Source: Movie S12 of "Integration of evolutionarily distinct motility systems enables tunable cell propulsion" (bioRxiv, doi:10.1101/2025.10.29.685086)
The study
M. xanthus has two surface motility systems, A-motility (gliding, through focal-adhesion complexes) and S-motility (twitching, through type IV pili at the leading pole). The authors track single cells of strains with one or both systems and ask how the systems are used within a cell.

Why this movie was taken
It is the both-systems strain (A⁺S⁺) in a calcium series; companion movies show single-system mutants. Cells carry ΔfrzE, which abolishes directional reversals. They lie on chitosan-coated glass in a microfluidic chamber, where buffers of increasing CaCl₂ are introduced in sequence. Six labelled panels: top 0, 0.4, 0.7 mM; bottom 0.9, 2, 4 mM. These are tracking displays derived from phase contrast, not fluorescence: coloured rods appear to be segmented cells (colours probably only identify cells), and lines are paths of leading pole, centre and lagging pole, colour-coded by time. Tracked every 1 s, played at 50 frames per second (about 50× real time). No clock or scale bar; whether all panels last equally long is not stated.

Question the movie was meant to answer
Does extracellular calcium affect how these cells move, and if so, how?

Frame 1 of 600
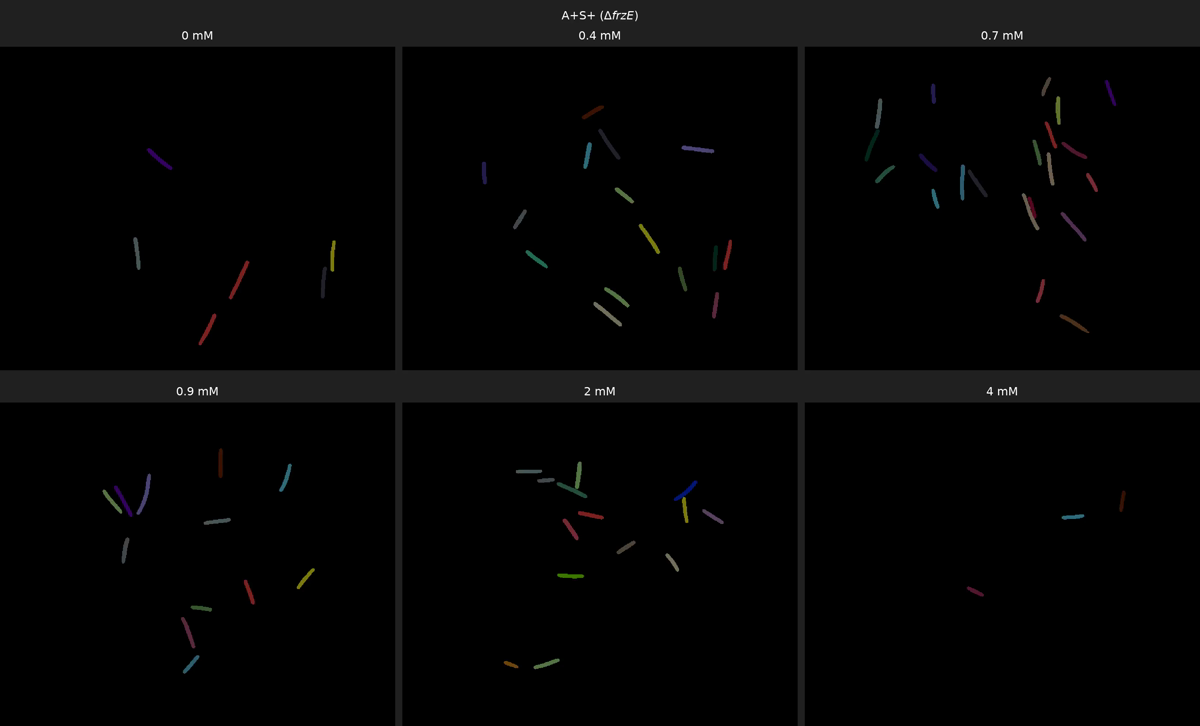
Each rod is a *Myxococcus xanthus* cell with two engines. For gliding (A-motility), Agl–Glt complexes assemble near the leading pole, couple to surface adhesins such as CglB, and drive the cell forward while held as focal adhesions. For twitching (S-motility), type IV pili extend from the leading pole, attach and retract, pulling the cell. Normally Frz signalling periodically swaps the poles. Without FrzE that switch is disabled, so leading and lagging poles should keep their identities, leaving speed and path shape easier to read.

The series asks whether extracellular calcium changes how these engines work. Both could plausibly depend on it. CglB has a von Willebrand A domain, a fold that in many adhesins holds a divalent cation. In *M. xanthus* itself, the pilus priming and tip protein PilY1.1 binds calcium and is stabilised by it (PMC8833165). Because both systems are intact here, any effect will be their combined output; the single-system mutants are needed to separate them.

At this moment, the cells lie in scattered orientations, mostly singly with a few touching, and no pole has yet left a path, so neither motion nor leading pole can be judged. Only three cells are shown at 4 mM and six at 0 mM, against a dozen or more elsewhere. This could reflect attachment, but equally tracking selection, so it is not yet a calcium effect.

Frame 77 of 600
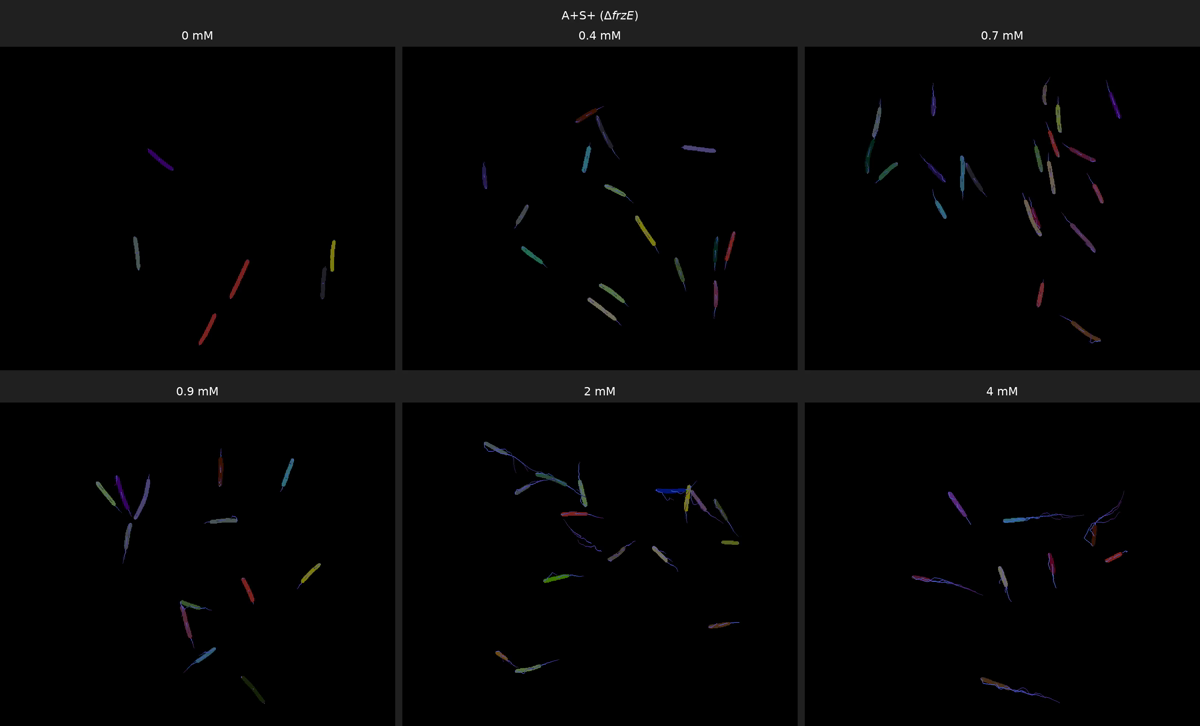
Over about 76 s, cells advance farther at higher calcium, as expected if calcium helps A- or S-motility gain traction or become active. At 0 mM, all six cells stay attached but almost stationary, so chitosan holds them without productive propulsion. At 0.4–0.9 mM, most creep less than a body length along their long axis. Several at 2 mM go farther, and the fastest at 4 mM cover roughly two body lengths.

At 4 mM, one cell runs nearly straight while another turns sharply, and some pole paths fray sideways. Pilus retraction could swing a leading pole like this, whereas smooth runs fit focal adhesions, but the paths alone cannot assign the engine. Many cells at 2 and 4 mM head in a similar direction, so flow may bias heading.

Tracked cells at 4 mM rise from three to about eight, some first appearing mid-field, so the initial count said little about attachment.

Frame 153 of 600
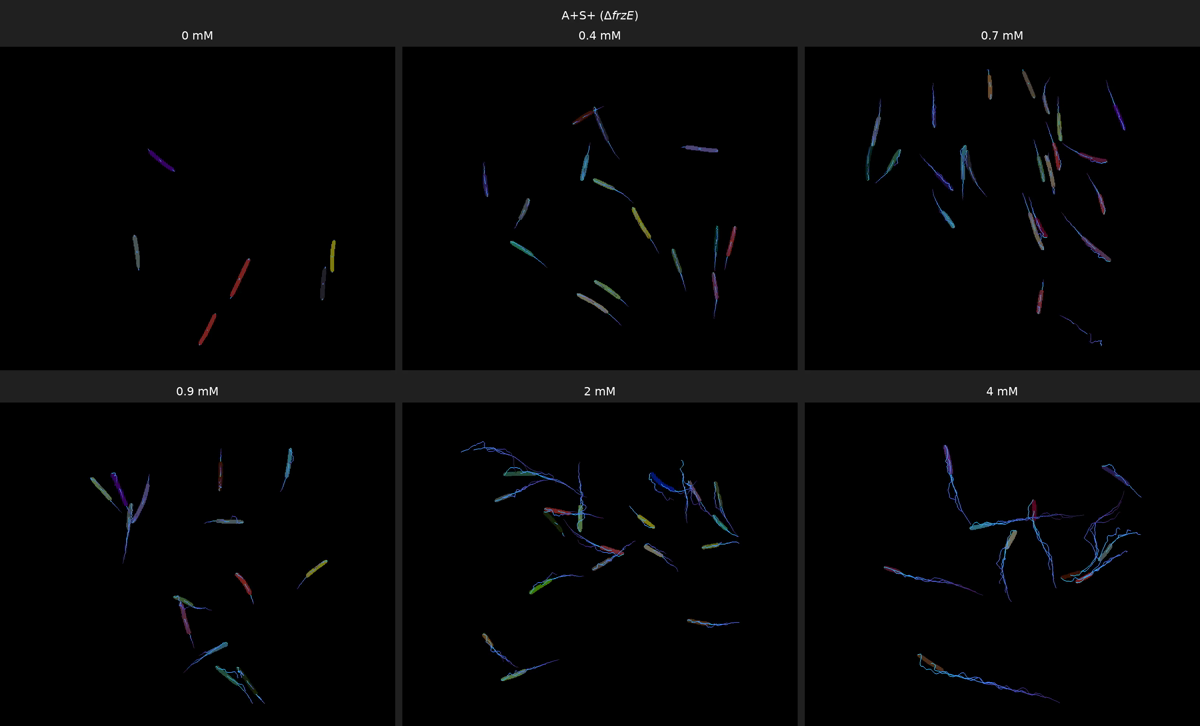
Calcium now seems to change how cells travel as well as how far. At 0 mM the six cells remain attached and stalled. At 0.4 and 0.7 mM the slow cells keep going, many now displaced by roughly a body length or less, and their mostly smooth paths follow the long axis, which suits steady A-motility.

Lateral pole sway is clearest at 2 and 4 mM, where one 2 mM cell swings its axis by roughly 40° while advancing less than half a body length, and it appears in a few 0.9 mM cells. S-motility pili pulling a loosely held leading pole could produce this, but weak body adhesion could too. Speed varies between cells even at 4 mM: the fastest cover about two body lengths while others slow to a little over one.

No tracked cell clearly backtracks, as ΔfrzE predicts. Many 0.7 mM cells head opposite to those at 0.4 mM, so flow in one fixed direction would not explain all headings. One 0.7 mM cell drops out of the tracking just as its leading pole reaches the edge of the field, so it most likely crept out of view and did not detach.

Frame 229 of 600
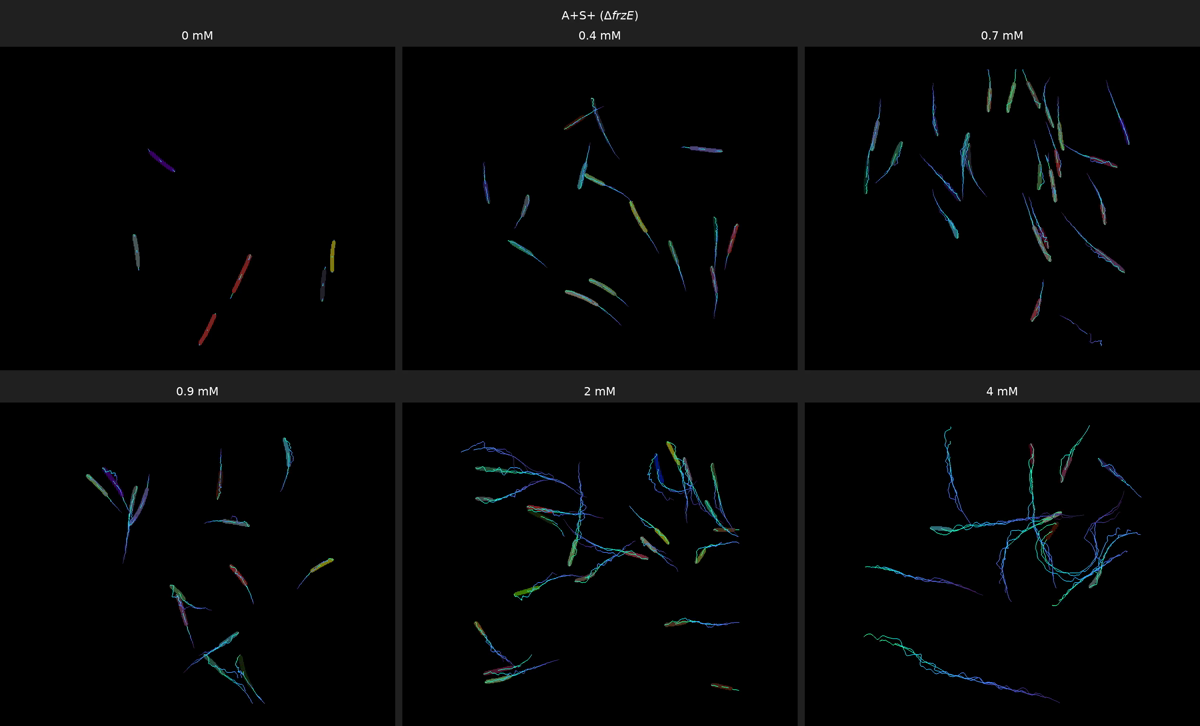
Cells at 2 and 4 mM calcium keep travelling while those at 0.4–0.9 mM only creep, so the clearest step in output still lies between 0.9 and 2 mM. At 4 mM several cells advance about two body lengths, and some leave the tracked area while others enter. Fast cells are therefore lost earliest, and total path length understates their speed.

One 4 mM cell sweeps through a broad U-turn with no visible backtracking. It reverses its heading by steering rather than by swapping poles, as ΔfrzE should allow. Side-to-side pole sway accompanies its forward progress, which fits pili attaching and retracting at changing angles. Companion cells without pili (ΔpilA) hold a steady axis even at 4 mM, whereas cells with pili but no gliding motor sway there. Calcium-dependent S-motility is therefore the better explanation, and stronger gliding with loose body adhesion the weaker one, although few ΔpilA cells were tracked at 4 mM.

At 0 mM, one cell has crept about a tenth of its length, so "stalled" was slightly too strong: propulsion is nearly, but perhaps not completely, absent.

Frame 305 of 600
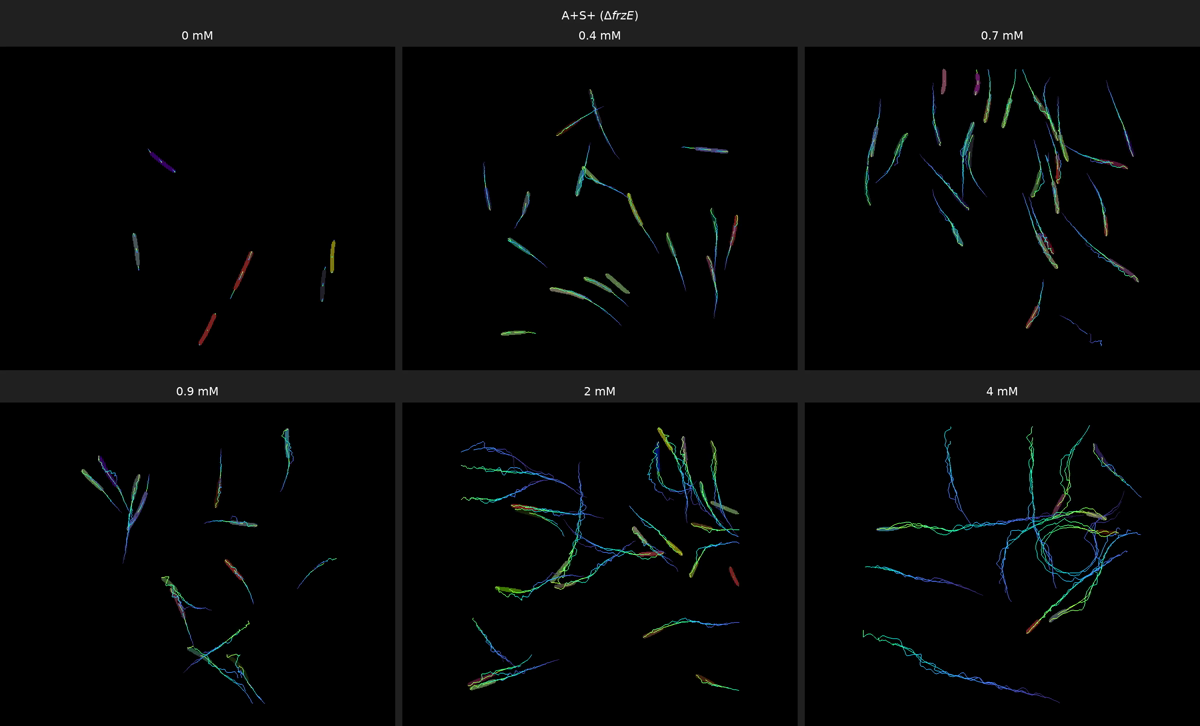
At 4 mM calcium, the cell that had begun a U-turn carries on turning the same way until it crosses its own earlier path, closing a circle a little over two body lengths across and showing sustained propulsion with stable polarity. It makes headway in nearly every direction, which argues against flow driving its movement. Independent pilus pulls at random angles should give less consistent turning, so a lasting asymmetry, such as a bent body or off-axis adhesion, is probably steering it. A neighbour bends more gently in the same sense. Most other cells advance about one and a half to two body lengths, poles still swaying, and one leaves the tracked area.

At 0.9 mM, sway is now marked at the ends of several tracks, although net progress stays small. Lateral pole freedom may therefore emerge at a lower calcium level than rapid travel, perhaps through intermittent pilus pulling or weakened body adhesion. One 0.9 mM cell is lost from tracking only after its leading pole has reached the edge of the field, so it probably crept out of view.

Cells at 0.4 and 0.7 mM keep creeping along their axes, while those at 0 mM remain essentially stalled.

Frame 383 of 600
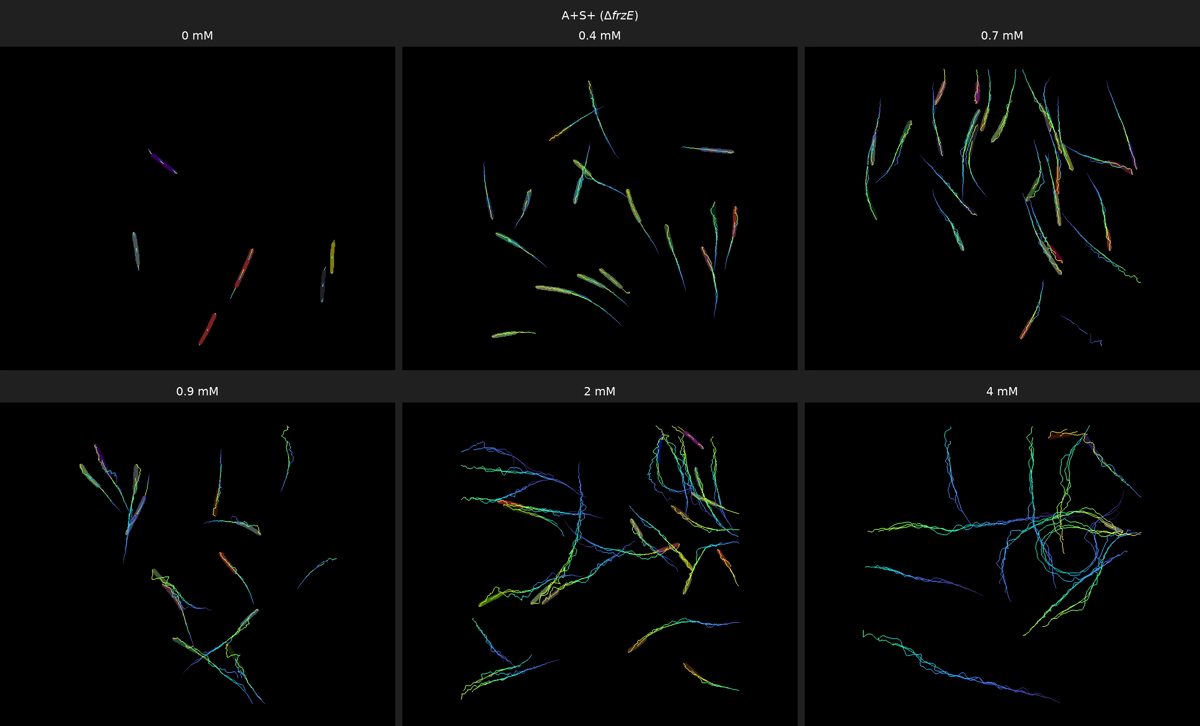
The cells keep their calcium-dependent behaviours, but turnover now distorts the comparison. At 4 mM, most tracked cells have run out of the area or lost their tracks. Few rods remain, and a newly tracked one near the edge sets off with its poles swaying. Their absence reflects earlier travel and tracking loss, so it is not evidence that motility is failing.

At 2 mM, individual cells differ strongly: one advances more than a body length, while another covers only about a third, close to the pace of the faster creepers at 0.4 and 0.7 mM. Calcium therefore seems to permit fast travel without imposing one speed; cells probably differ in how well their pili or adhesions engage.

At 0.9 mM, poles still swing sideways with little net advance, and a few 0.7 mM tracks now show slight fraying too. This supports sway appearing before rapid travel, perhaps from pilus pulls too brief or weakly anchored to move the whole body. Cells at 0.4 mM creep mostly smoothly along their axes, and those at 0 mM remain attached and essentially stalled.

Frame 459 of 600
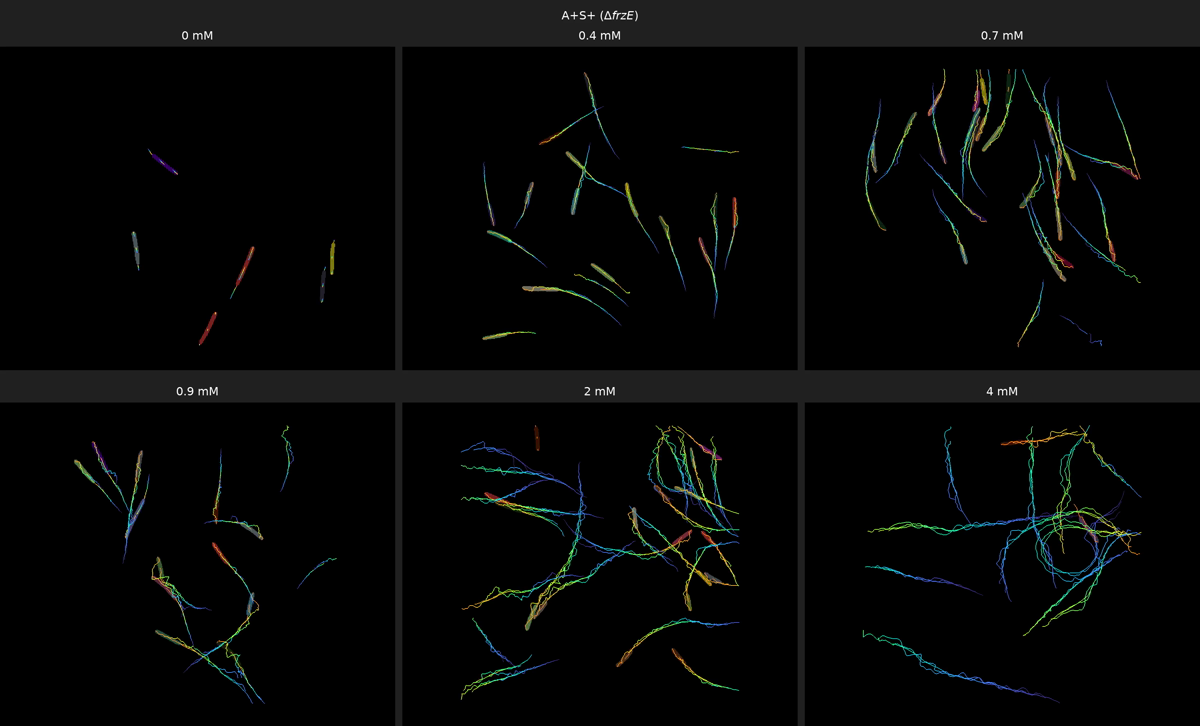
Motility persists at 4 mM rather than running down: the edge cell that had just set off now advances nearly two body lengths, its poles still swaying, and a second cell newly picked up in mid-field, beside the old loop, also moves off. Over the same 76 s, most cells at 0.4 mM glide only about a fifth to a third of a body length along their axes, so calcium still separates sustained travel from creep even though few cells remain at 4 mM.

At 2 mM, steady movers cover roughly half a body length or more. One swings its front toward a new heading as it advances, another runs out of the tracked area, and new cells enter. At 0.9 mM, one cell makes about half a body length while another mostly swings its pole. This overlap suggests a graded rise in output, with cells differing in how well pili or adhesions engage, rather than a sharp threshold between 0.9 and 2 mM.

At 0 mM, cells remain attached and essentially stalled.

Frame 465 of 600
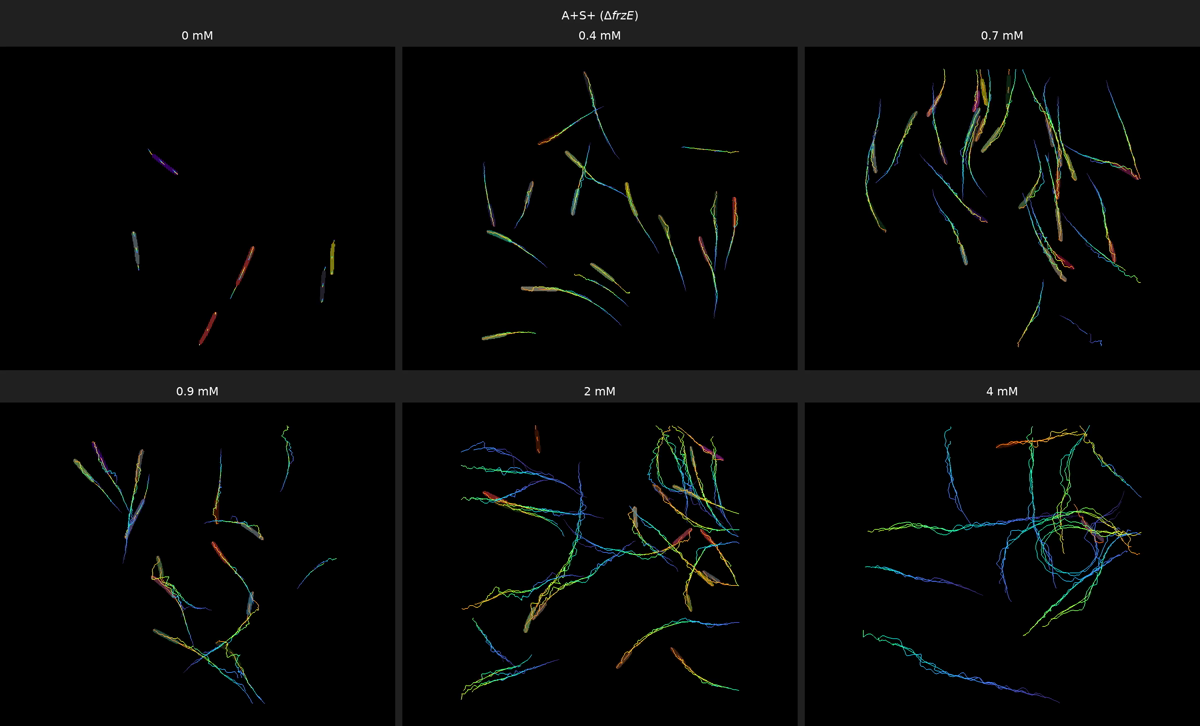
The cells simply continue as before, since these six seconds are too short for much travel. At 4 mM calcium, the cell that came in from the edge moves forward by about a sixth of a body length, matching its earlier pace. This fits sustained propulsion, though it cannot show whether pili, focal adhesions or both supply the force. Cells at 0.4–0.9 mM barely shift, as expected for slow creep, and none visibly backtracks.

The cells at 0 mM remain attached and essentially stalled. One of them loses its segmented outline for a single second but is recovered in the same place and orientation, so it did not detach. A tracking lapse can therefore mimic cell loss.

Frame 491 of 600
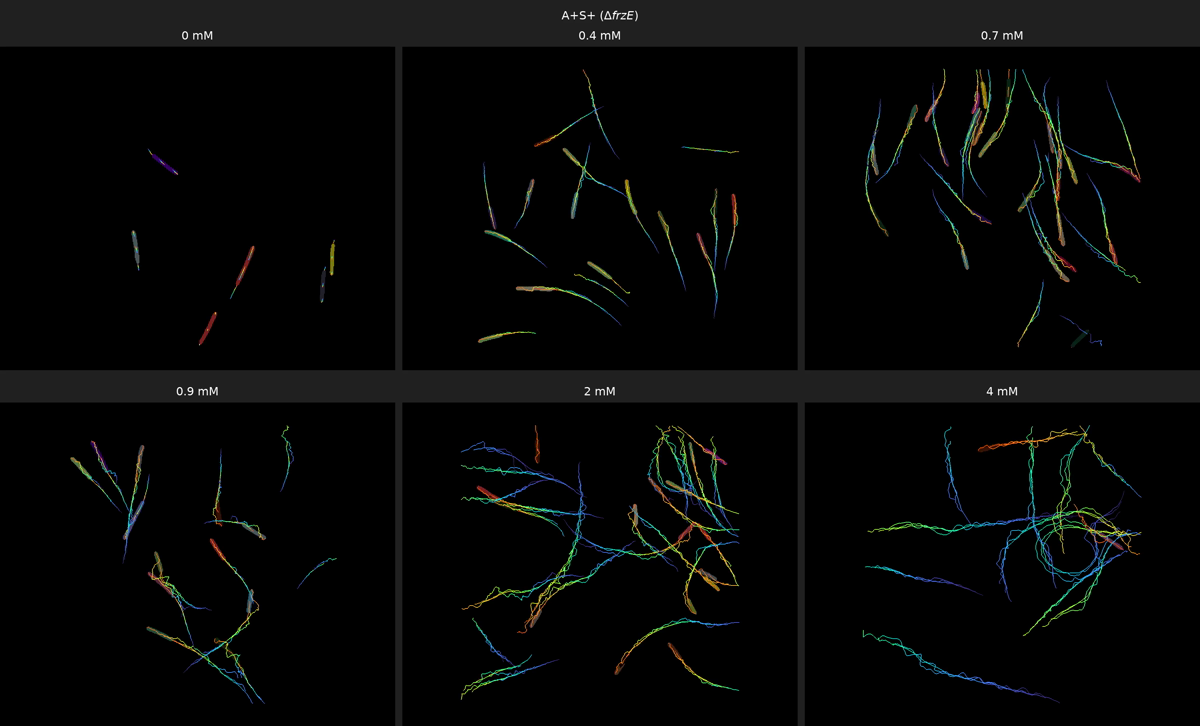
The cells keep their calcium-dependent paces: over these 26 s the 4 mM cell that came in from the edge, and the one picked up later beside the old loop, each advance about two thirds to three quarters of a body length, while the steadier 0.4 mM cells manage only about a tenth. The active cells at 0.9 mM and several at 2 mM overlap at roughly 0.15 body length, supporting a graded rise in output. Motors that engage more often, or anchors that slip less, could each produce this, and with both systems intact the paths cannot distinguish them. No cell clearly backtracks, and those at 0 mM remain stalled.

At 2 mM, a cell that had just entered keeps going into the field and covers about 0.4 of its length, its front wavering from side to side. At 0.7 mM, a rod appears at the edge of the field, lying across the track of the cell that left there much earlier. It is probably a different cell, though the same one returning cannot be excluded.

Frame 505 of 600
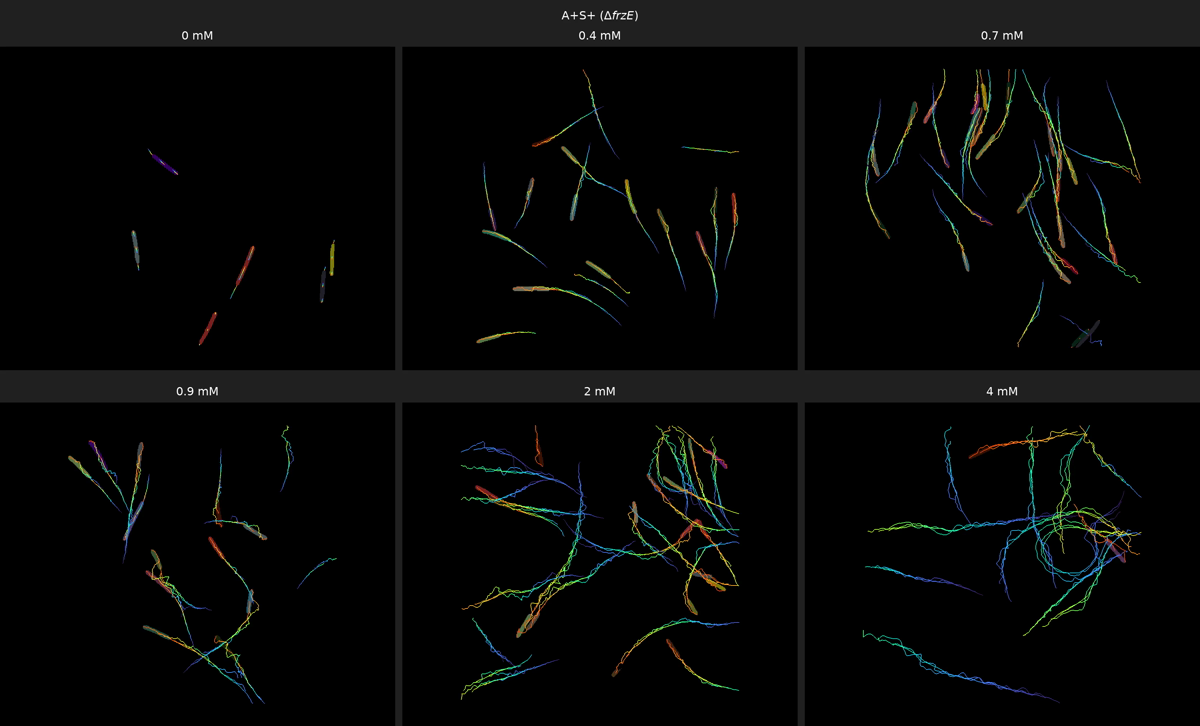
The cells keep their calcium-dependent paces over these 14 s. Both 4 mM cells still tracked advance about half a body length, with no sign of their propulsion running down. The most active 0.9 mM cells make roughly a tenth to an eighth, and the 0.4 mM cells still less, along their axes. Cells at 0 mM stay attached and stalled.

Some 2 mM cells lose their segmented outline and regain it in nearly the same place and orientation, so they stayed on the surface. The recent arrival at 2 mM also keeps moving and swings its front to one side as it advances, so its leading pole is pulled or slips off the old axis.

At 0.7 mM, a second, longer outline now lies alongside the rod at the field edge, with the two nearly parallel. They may be two neighbouring cells or one cell outlined twice; neither is clearly travelling, so they add nothing to the comparison of speeds.

